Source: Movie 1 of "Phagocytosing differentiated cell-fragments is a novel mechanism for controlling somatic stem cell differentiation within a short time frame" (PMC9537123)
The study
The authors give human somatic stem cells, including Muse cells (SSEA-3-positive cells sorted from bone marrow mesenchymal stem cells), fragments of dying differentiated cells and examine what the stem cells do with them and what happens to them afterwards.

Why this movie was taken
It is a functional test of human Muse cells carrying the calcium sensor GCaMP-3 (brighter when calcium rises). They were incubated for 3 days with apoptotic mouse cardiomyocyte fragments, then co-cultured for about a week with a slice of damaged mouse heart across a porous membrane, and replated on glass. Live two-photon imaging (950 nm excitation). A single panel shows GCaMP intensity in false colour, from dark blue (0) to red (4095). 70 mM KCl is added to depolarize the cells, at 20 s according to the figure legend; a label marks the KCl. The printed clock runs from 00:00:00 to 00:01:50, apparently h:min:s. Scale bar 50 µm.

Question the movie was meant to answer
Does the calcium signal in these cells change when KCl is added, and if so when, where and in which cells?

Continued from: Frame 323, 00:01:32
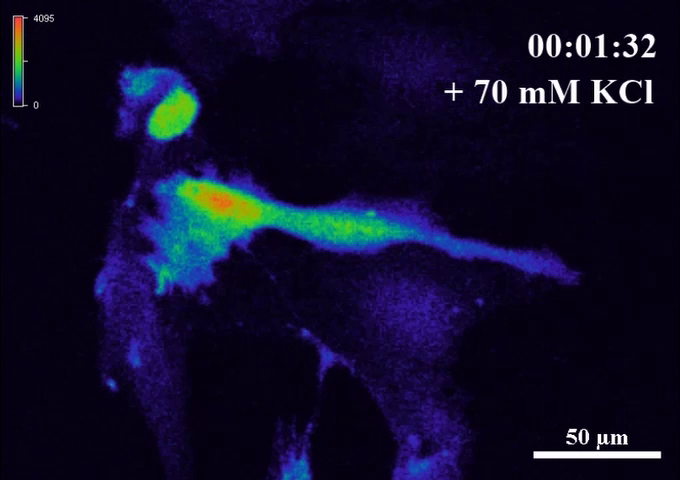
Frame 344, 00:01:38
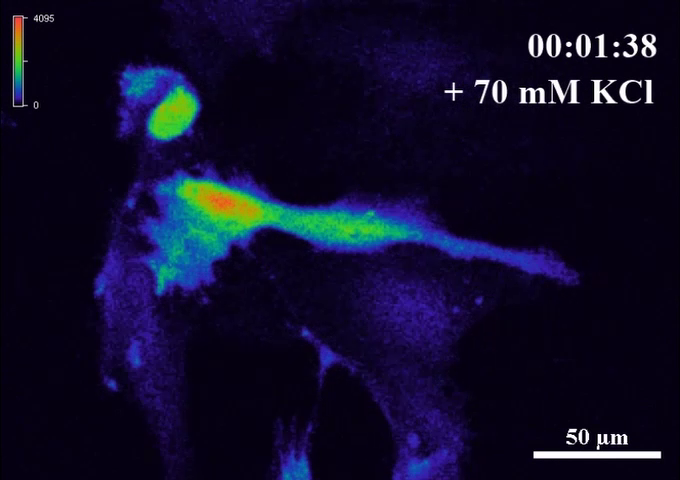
The spindle-shaped cell is in a near steady state, with calcium supply perhaps very slightly ahead of removal. GCaMP-3 signal in the elongated body and the thicker middle is about 3–4% higher at 98 s than at 92 s, while the sheet changes little. The oval does not brighten with them, so a general gain in brightness is unlikely, but a gain this small is close to the noise and is not an oscillation.

Such a plateau fits the voltage expected in 70 mM KCl, around −20 to −15 mV. In cardiomyocytes, some L-type channels can stay open where activation and inactivation overlap, giving a small "window" current. Store-operated entry or weakened exchanger extrusion could look the same, and only a channel blocker would tell them apart.

The thin strand persists without any calcium change beside it. The flat cells below and beside the broad end stay several times above rest, the oval and edge cells do not respond, and the spindle cell does not shorten.

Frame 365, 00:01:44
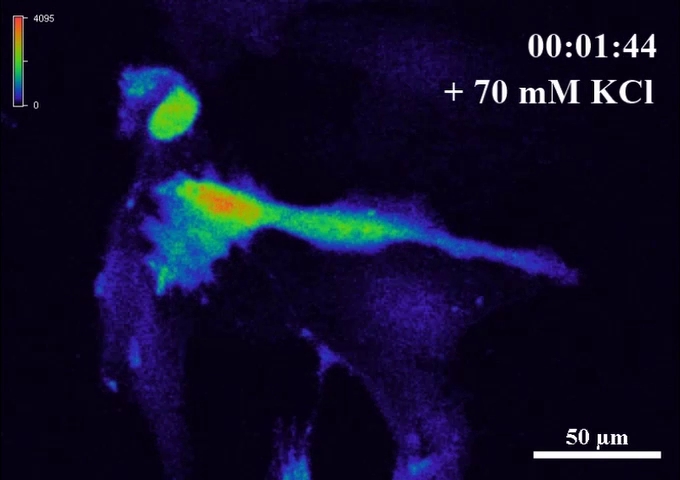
The spindle-shaped cell holds its raised calcium. GCaMP-3 signal in the elongated body touches a very shallow crest at about 100 s and is back by 104 s, within about 2% of its level at 98 s, so the near steady state still describes the cell. The thicker middle, thin tip and adjoining sheet stay level, all still several times above their resting signal about 75 s after the rise began.

The persistence suggests that calcium entry is still being supplied while KCl remains: a single release from internal stores would probably have been largely pumped away by now, unless extrusion is badly weakened. This movie cannot separate the two without KCl washout.

The flat neighbours are also still above rest. The cell beside the broad end even edges up, the cell below drifts down slowly, and the two above have lost most of their rise, so sustained elevation is a property of several cells but not of all. The oval and its crescent and the two edge cells remain unresponsive, and the thin strand persists. The spindle cell neither oscillates nor shortens, so sustained calcium elevation is shown here, but not beating or contraction.

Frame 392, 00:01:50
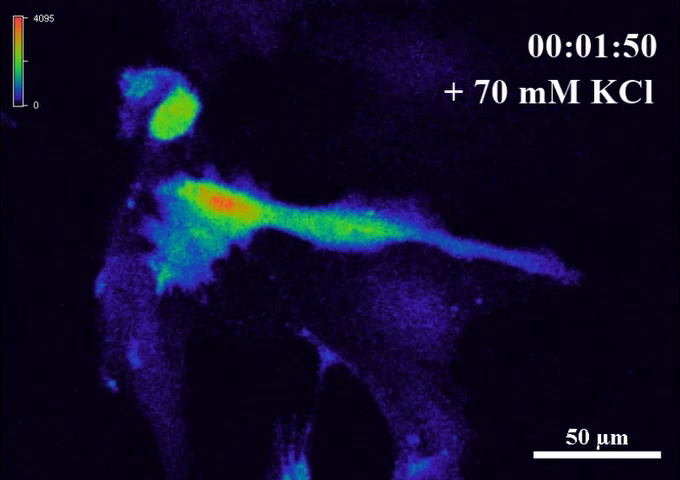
The spindle-shaped cell ends the movie on its calcium plateau, about 80 s after the rise began. GCaMP-3 signal in the elongated body is the same as at 104 s, nearly ten times rest, and the thicker middle holds at almost four times rest, while the sheet is at most slightly dimmer. Calcium supply and removal therefore appear balanced, probably by residual influx under lasting depolarization.

The movie thus shows a response in several cells, starting together about 10 s after the KCl label. The spindle cell rises along its whole length; its middle crests first, and a second, larger rise follows in the broad end, which may belong to an overlapping cell. The flat neighbours rise several-fold from a very faint baseline and end between about two and five times rest. The rounded cell and the two edge cells never show a clear sustained response. This fits voltage-gated calcium entry, but slow, sustained loading without beating is not specific to cardiomyocytes: L-type channels are reported in many mesenchymal stem cells, though functional ones were found in under 1% of human fat-derived cells (PMC6669004). Untreated Muse cells, a vehicle addition and an L-type blocker would be needed to identify the route and link it to the treatment.

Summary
In excitable cells, raised potassium depolarizes the membrane, opens voltage-gated calcium channels and can trigger store release, while pumps and exchangers clear calcium. GCaMP-3 reports the balance, though its brightness also depends on sensor amount and cell thickness. These treated human Muse cells rested quietly until 28 s, without transients or waves. The KCl label appeared at 20 s. At about 30 s calcium began rising in the spindle-shaped cell and, in the same 2 s step, in the flat cells around it, probably as potassium reached the whole field. The spindle's thicker middle crested at 38–40 s, at about six times rest. Its broad end then went through a second, larger rise: an elongated body peaked at 46–50 s at about 12 times rest, near the top of the scale, the thin sheet at 56–58 s and its far corner at about 64 s. All regions then fell slowly until about 85 s and held a plateau to 110 s, so supply probably matched removal while the membrane remained depolarized. The cell neither oscillated nor visibly shortened. The rounded cell with the bright oval and the two edge cells gave no clear sustained response.

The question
Calcium signal does change after KCl, and in several cells. The spindle-shaped cell is at baseline at 28 s, rising at 30 s, at its peak at 38–50 s depending on the region, and still four to ten times above rest at 110 s. The rise covers the whole cell, including its thin tip, but is greatest in the broad end. The flat neighbours are dim in absolute terms but rise about 4.5 to 6 times above their own baseline; at the end they are still about two to five times above rest. The edge cells brighten by about a third at 30–32 s, when the focus was disturbed, and return; the oval stays within about a tenth of baseline. Without a vehicle control, untreated Muse cells or channel blockers, the movie does not establish the calcium route or cardiomyocyte identity.

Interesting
The broad end behaves like a separate compartment. At the neck the signal drops from about 12 to 5 times rest within roughly 5 µm, and that step stays in place for over a minute, although both sides had equal resting signal. Two overlapping cells is the best guess; a nucleus is possible but does not explain the late sheet. The step is fairly certain, its cause is not. Nuclear and membrane dyes, plus a ryanodine-receptor blocker, would help.

Flat neighbours and the spindle's middle start together and rise with nearly the same time course, then recover at different rates. This suggests a shared stimulus and cell-specific clearance. A disturbance at 30 s, when the crescent was redrawn and the cells began to shift by about 2 µm, could add to the faint signals, but probably not several-fold. A calcium-insensitive reference fluorophore, z-stacks and ionomycin to check sensor capacity would settle it, including in the silent cells.

The raised calcium persists without clear oscillation in several cells. It could reflect L-type window current, store-operated entry or weakened exchanger extrusion. KCl washout, nifedipine and calcium-free medium would test these routes; electrical pacing with faster imaging would test for beat-like transients.

